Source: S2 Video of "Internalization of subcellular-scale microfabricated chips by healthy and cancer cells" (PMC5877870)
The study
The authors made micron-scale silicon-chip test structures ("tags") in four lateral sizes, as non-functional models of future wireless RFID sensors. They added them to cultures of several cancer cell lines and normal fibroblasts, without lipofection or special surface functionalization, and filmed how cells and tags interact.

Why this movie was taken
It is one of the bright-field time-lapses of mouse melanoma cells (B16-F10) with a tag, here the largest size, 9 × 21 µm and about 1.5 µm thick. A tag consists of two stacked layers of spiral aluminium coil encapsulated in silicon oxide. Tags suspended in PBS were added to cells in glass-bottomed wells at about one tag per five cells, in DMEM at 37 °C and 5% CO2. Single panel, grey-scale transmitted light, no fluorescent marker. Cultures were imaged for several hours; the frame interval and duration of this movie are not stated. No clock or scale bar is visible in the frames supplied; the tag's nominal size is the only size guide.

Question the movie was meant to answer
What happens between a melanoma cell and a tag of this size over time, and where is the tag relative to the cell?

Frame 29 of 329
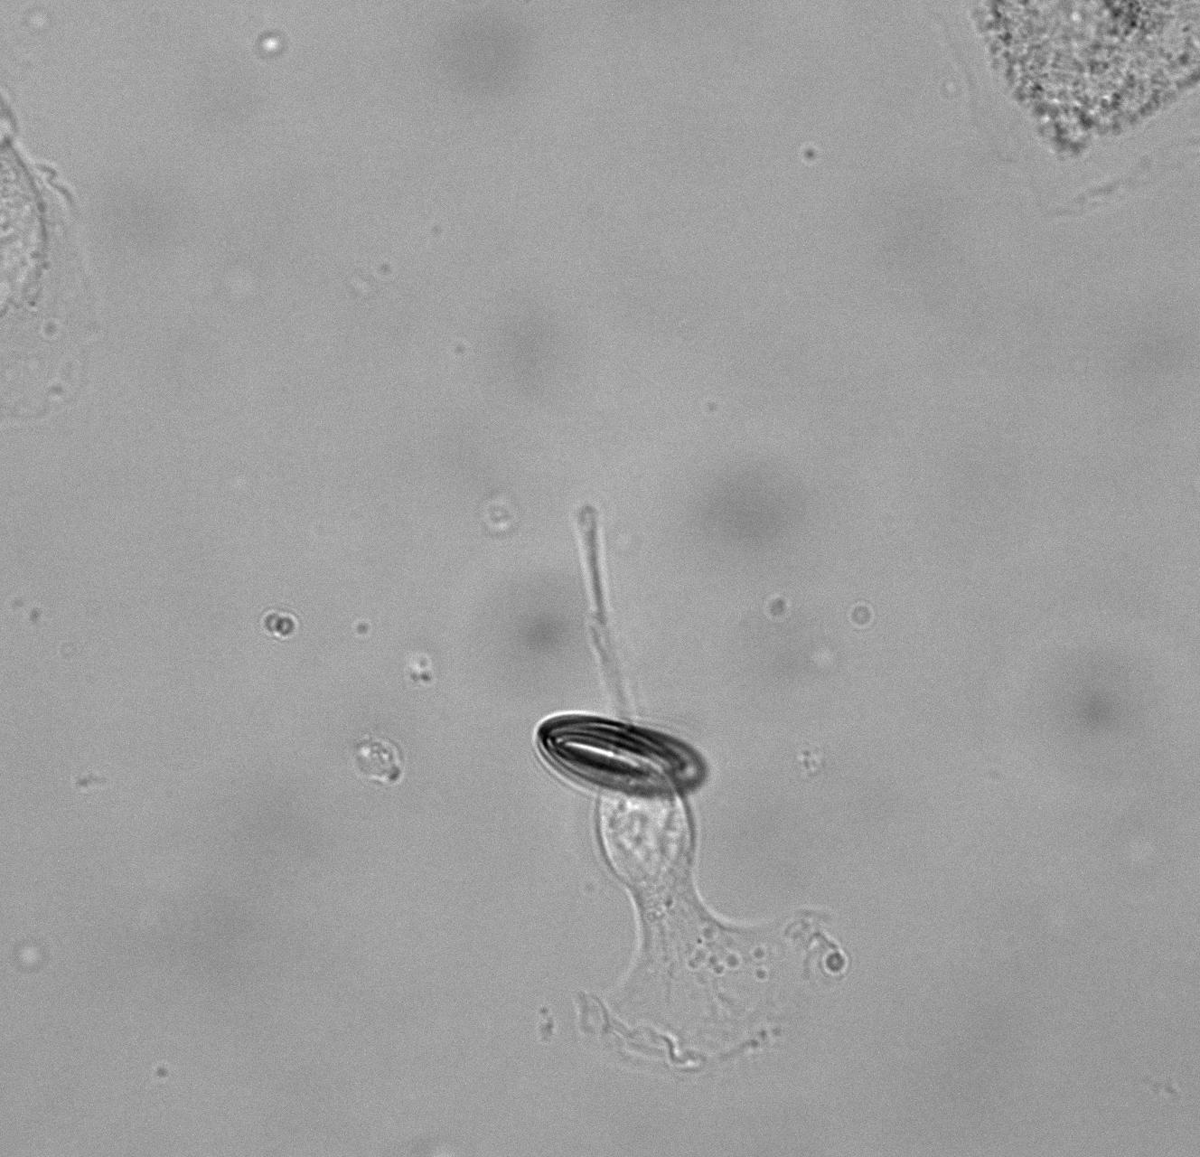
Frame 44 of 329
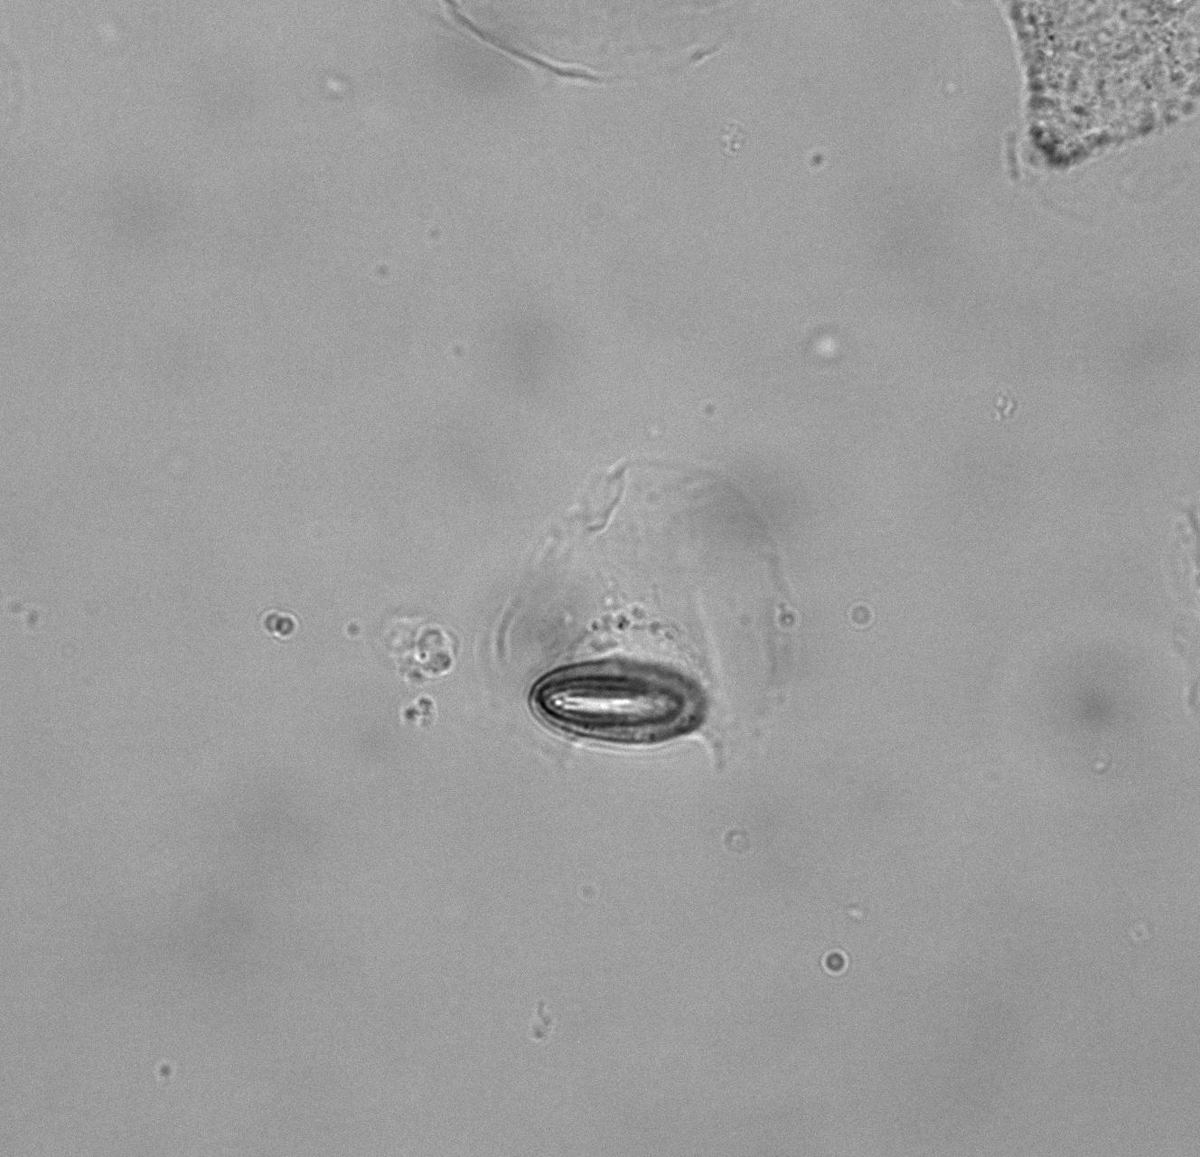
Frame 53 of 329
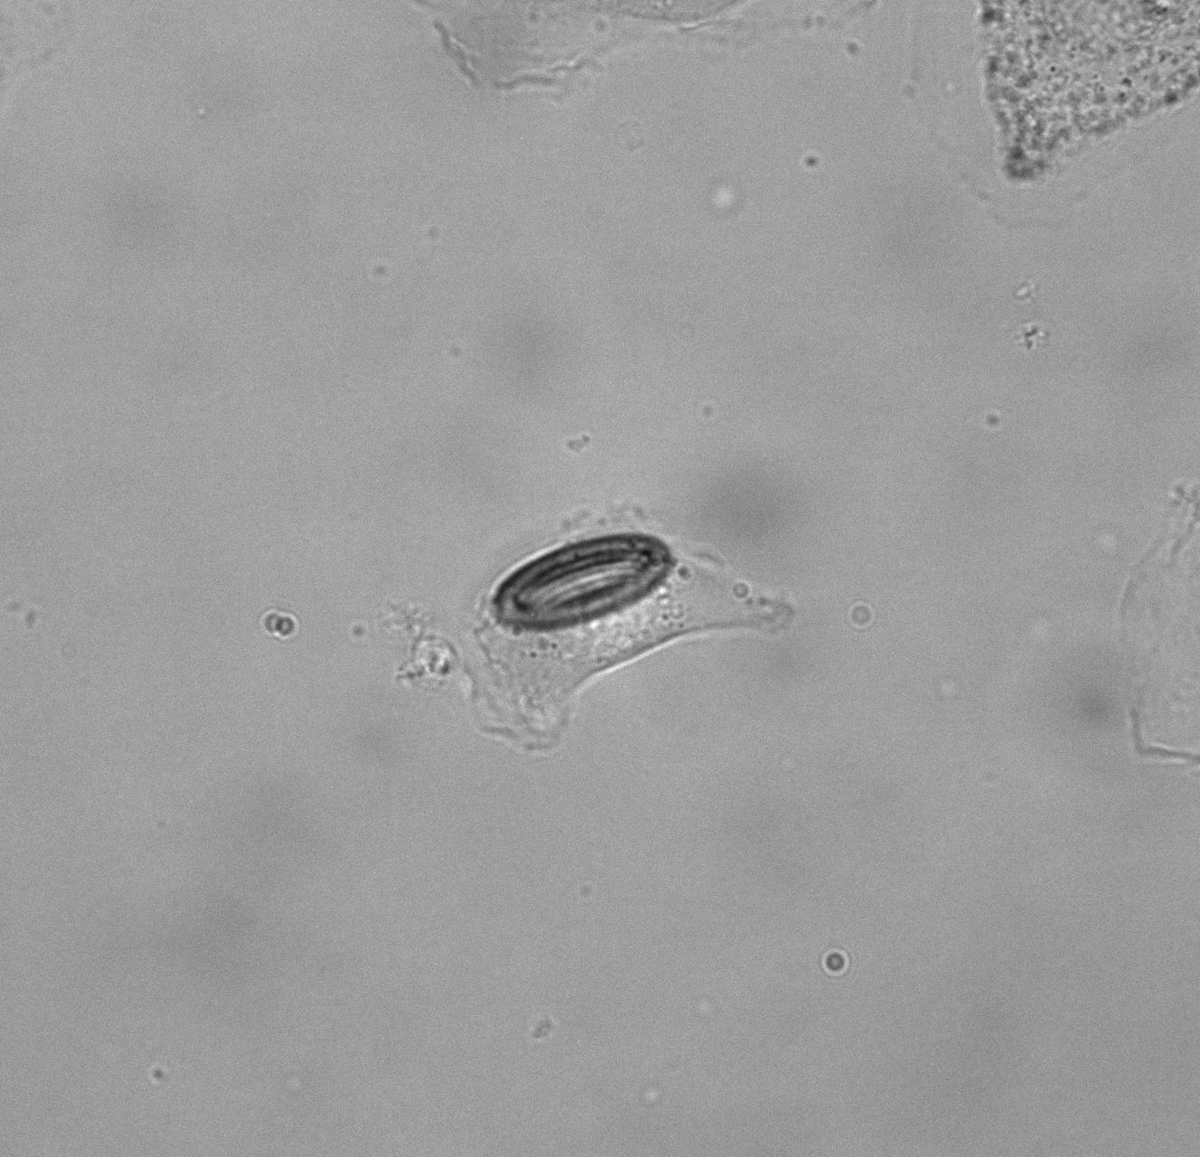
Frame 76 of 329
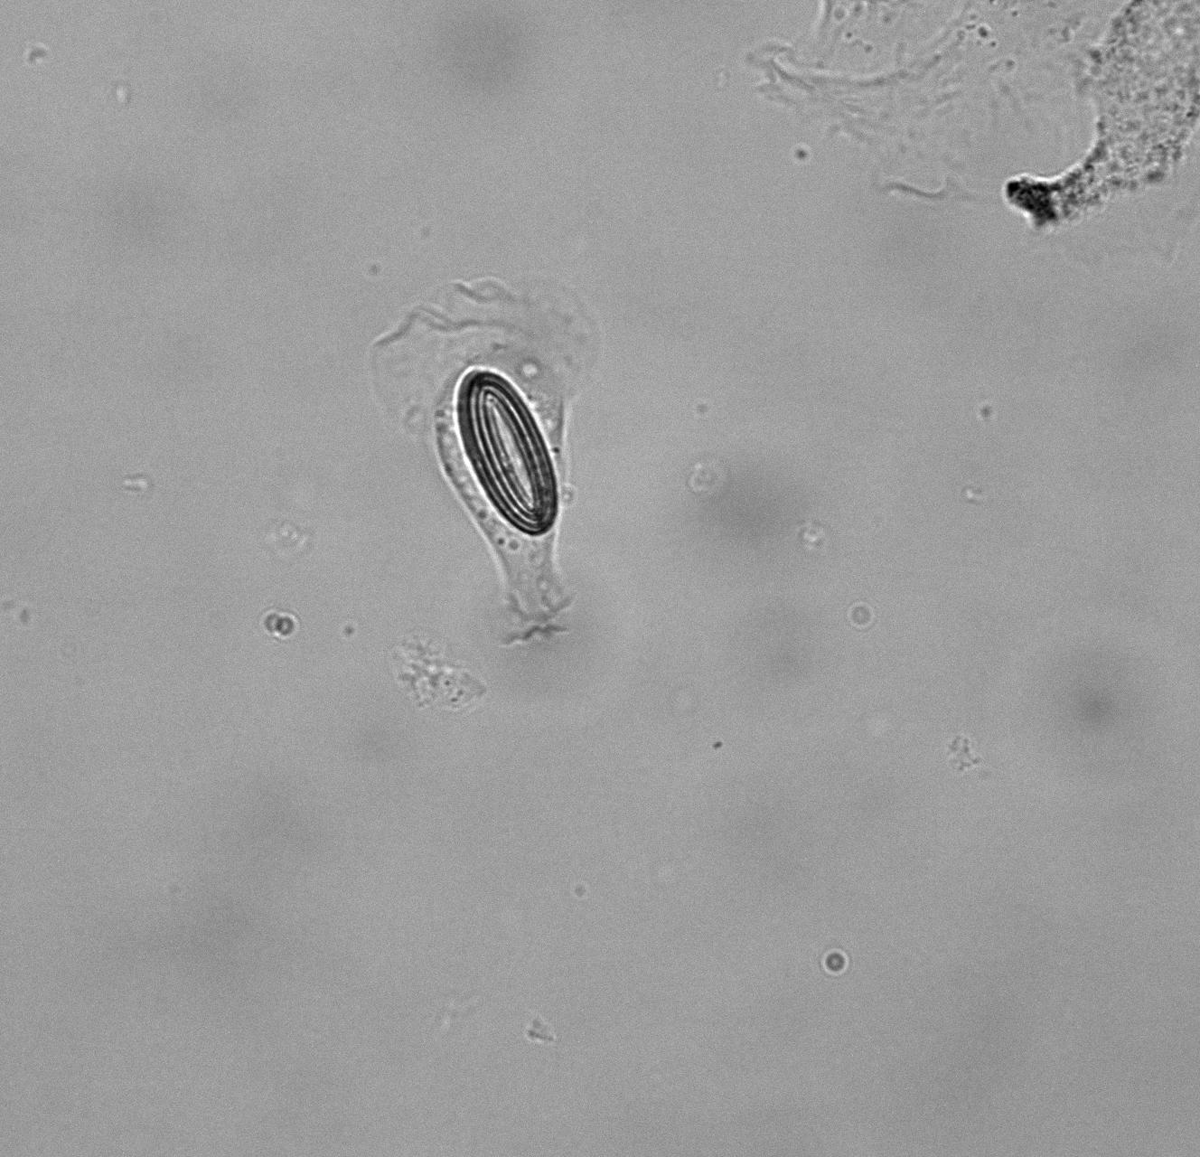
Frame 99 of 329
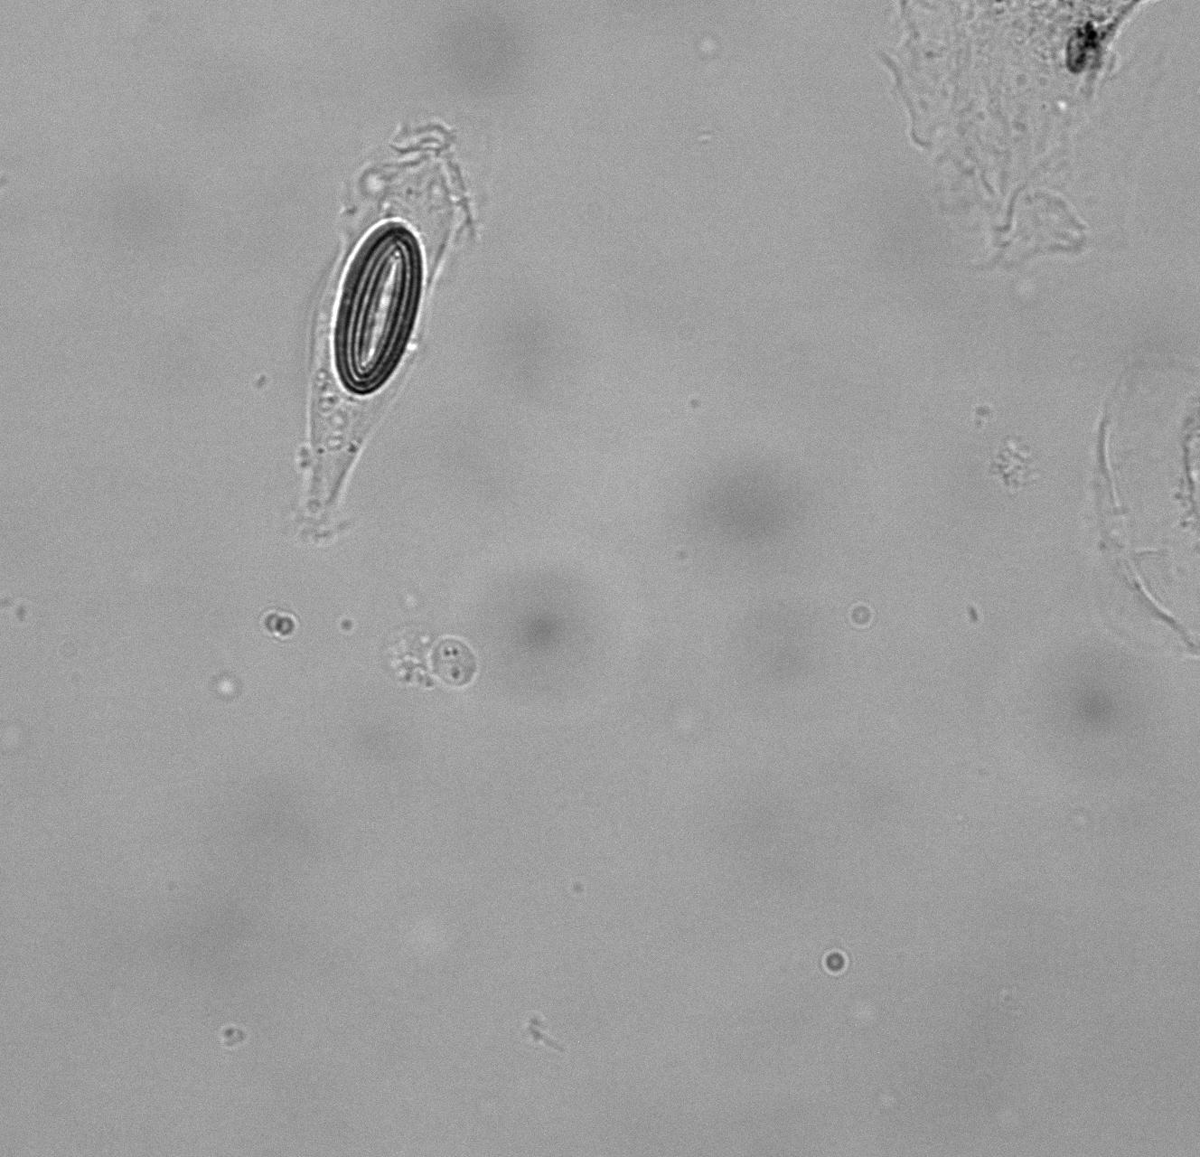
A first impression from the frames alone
Candidate uptake captured: tipped, overhanging tag levels as ruffles surround its free end. Seen: at frame 57 the coil is blurred and the tag sits at the cell's outer edge. By frame 66 it is sharp, nearly full width and edged by ruffles, and by frames 75-76 cytoplasm lies beyond both flanks and both ends. Stationary particles keep their focus, so the tag's seating changed. Established: non-professional cells can ruffle over particles. Unusual because the plate is about a third of the stretched cell's length and cannot bend, so closure would have to proceed along a flat slab, perhaps after it tips down. A cell sliding beneath a falling tag would look similar.

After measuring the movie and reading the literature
Tilted chip drops flat, then cell ruffles surround it
In one filmed melanoma cell, a rigid 21-micrometre chip overhanging the cell edge levelled towards the focal plane and cell ruffles then appeared around its free end, but whether membrane closed over it was not tested and cannot be told from this movie.

First, what is missing: nothing in this movie tests whether membrane closed over the chip. That needs a labelled z-stack or an impermeant label on the tag, and no such data exist for this cell.

What is seen comes from one event in one melanoma cell. In frames 44-58 the 21 µm plate is blurred (sharpness 4.1). From frame 60 it averages 10-11, while particles fixed to the glass keep their focus and position, so the plate moved and the microscope did not. The clearest pose is frame 59, two frames later than the reader said: the attached end is sharp and the free end, past the cell edge, is blurred, at a tilt of roughly 40°. By frame 63 it is level. In frames 59-64 texture around the free end equals empty background. At 65-66 ruffles appear there and soon ring the whole perimeter; the far flank rises slightly earlier, with a dip at frame 65. The tag afterwards moves with the cell.

Several measurements count against reading this as completed uptake. The tag looked just as ringed at frames 48-52, before the episode. One end is bare at 71-72 and one flank at 88-91. In frames 81-150 only half of the frames (35 of 70) have nine-tenths of the perimeter textured. Sharpness sinks around frames 83-95 into the range of frames 1-40, so focus is only a partial guide to height. The order also does not repeat: 0 of 4 other movies show levelling and then ruffling, and S1, the nearest parallel, shows covering first and levelling later.

I therefore put engulfment in these frames at about 0.45. A tag trapped under the cell, a tag already wrapped, or a tag still on top share the rest. The paper shows tags inside other melanoma cells, which makes uptake plausible here without proving it.

The paper reports this uptake and shows this cell in Fig 2b, but its panels appear to jump from about frame 41 to 75, over the levelling and first ruffles; the text read describes neither. Fig 3 was not opened and my calls are spent. The nearest result I opened is the hinging of rods while vesicles wrap them. What remains new is a single description of a large plate levelling before ruffles reach its free end: visible, but of modest interest. Fast z-stacks with an impermeant tag label would settle it.

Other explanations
1. Cell spreads over a tag on the glass, which is dragged beneath it without closure, about 0.25. For: focus near the plane of the stationary particles; tag often at the margin. Against: carried a long way and later tilted out of plane (frames 253-278). No test run separates it from uptake.
2. Engulfment already happened at about frames 41-52, and a tightly wrapped tag protrudes at 59-64, about 0.18. For: ringed at 48-52; Fig 2b's close-spaced panels end near frame 41. Against: free end at background and cell edge ending at the tag at 59-63; but a tight membrane would not be visible, and the measured ring starts 10 px out.
3. Cell slides beneath a tag that stays on top, about 0.12. For: same projection; frames 83-95 are not sharper than the best of frames 1-40. Against: mean sharpness 10-11 after frame 60 versus 4-7 before. The cell is thin, so height is a weak test.
4. Refocus or stage drift: rejected by stationary particles. A longer time gap at 58-59 (61 px step) cannot be excluded.

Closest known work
PMC5877870 (opened): the same movie; reports the uptake, but not the tip-level-ruffle sequence.
PMC11025115 (opened, passages): nearest physical result. Rods side-attached to lipid vesicles hinge and rotate as they are wrapped. Same: reorientation of an elongated rigid particle during wrapping. Differs: passive vesicles, no ruffles, rods not plates.
PMC10030191 (opened, passages): uptake of bare microparticles by cancer cells, a passive adhesion stage then active engulfment. Differs: no large plates.
PMC11339096 (opened, passages): silicon oxide microchips in macrophages; authors suggest orientation affects wrapping. Differs: professional phagocytes, much smaller chips, no live sequence in passages read.
PMC7279308 (opened, one passage): lipofected silicon chips in HeLa cells.
PMC2991294, PMC8585483, PMC8446022: abstract openings only.
Left as new: one description of a 21 µm plate levelling before ruffles reach its free end.

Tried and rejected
Refocus or drift: rejected with stationary particles. Splice: whole-frame difference 6.97 at 58-59 against about 6.1 before, no shift of stationary particles. Perimeter texture as a test of engulfment: detects ruffles but is not specific, being 0.92-1.00 at frames 48-52. Bare-tag control in S10: failed because cells merged with the tag mask, not used; the free end at 59-64 and empty background served as internal reference. Persistent sharpness as proof of basal position: weakened by the fall around frames 83-95. Automatic tracking fails in the printed frames 180, 190 and 250 onward, so late frames were judged by eye. Not inspected: S5 and the remaining movies. No tests could be added at revision: the call budget was used up.

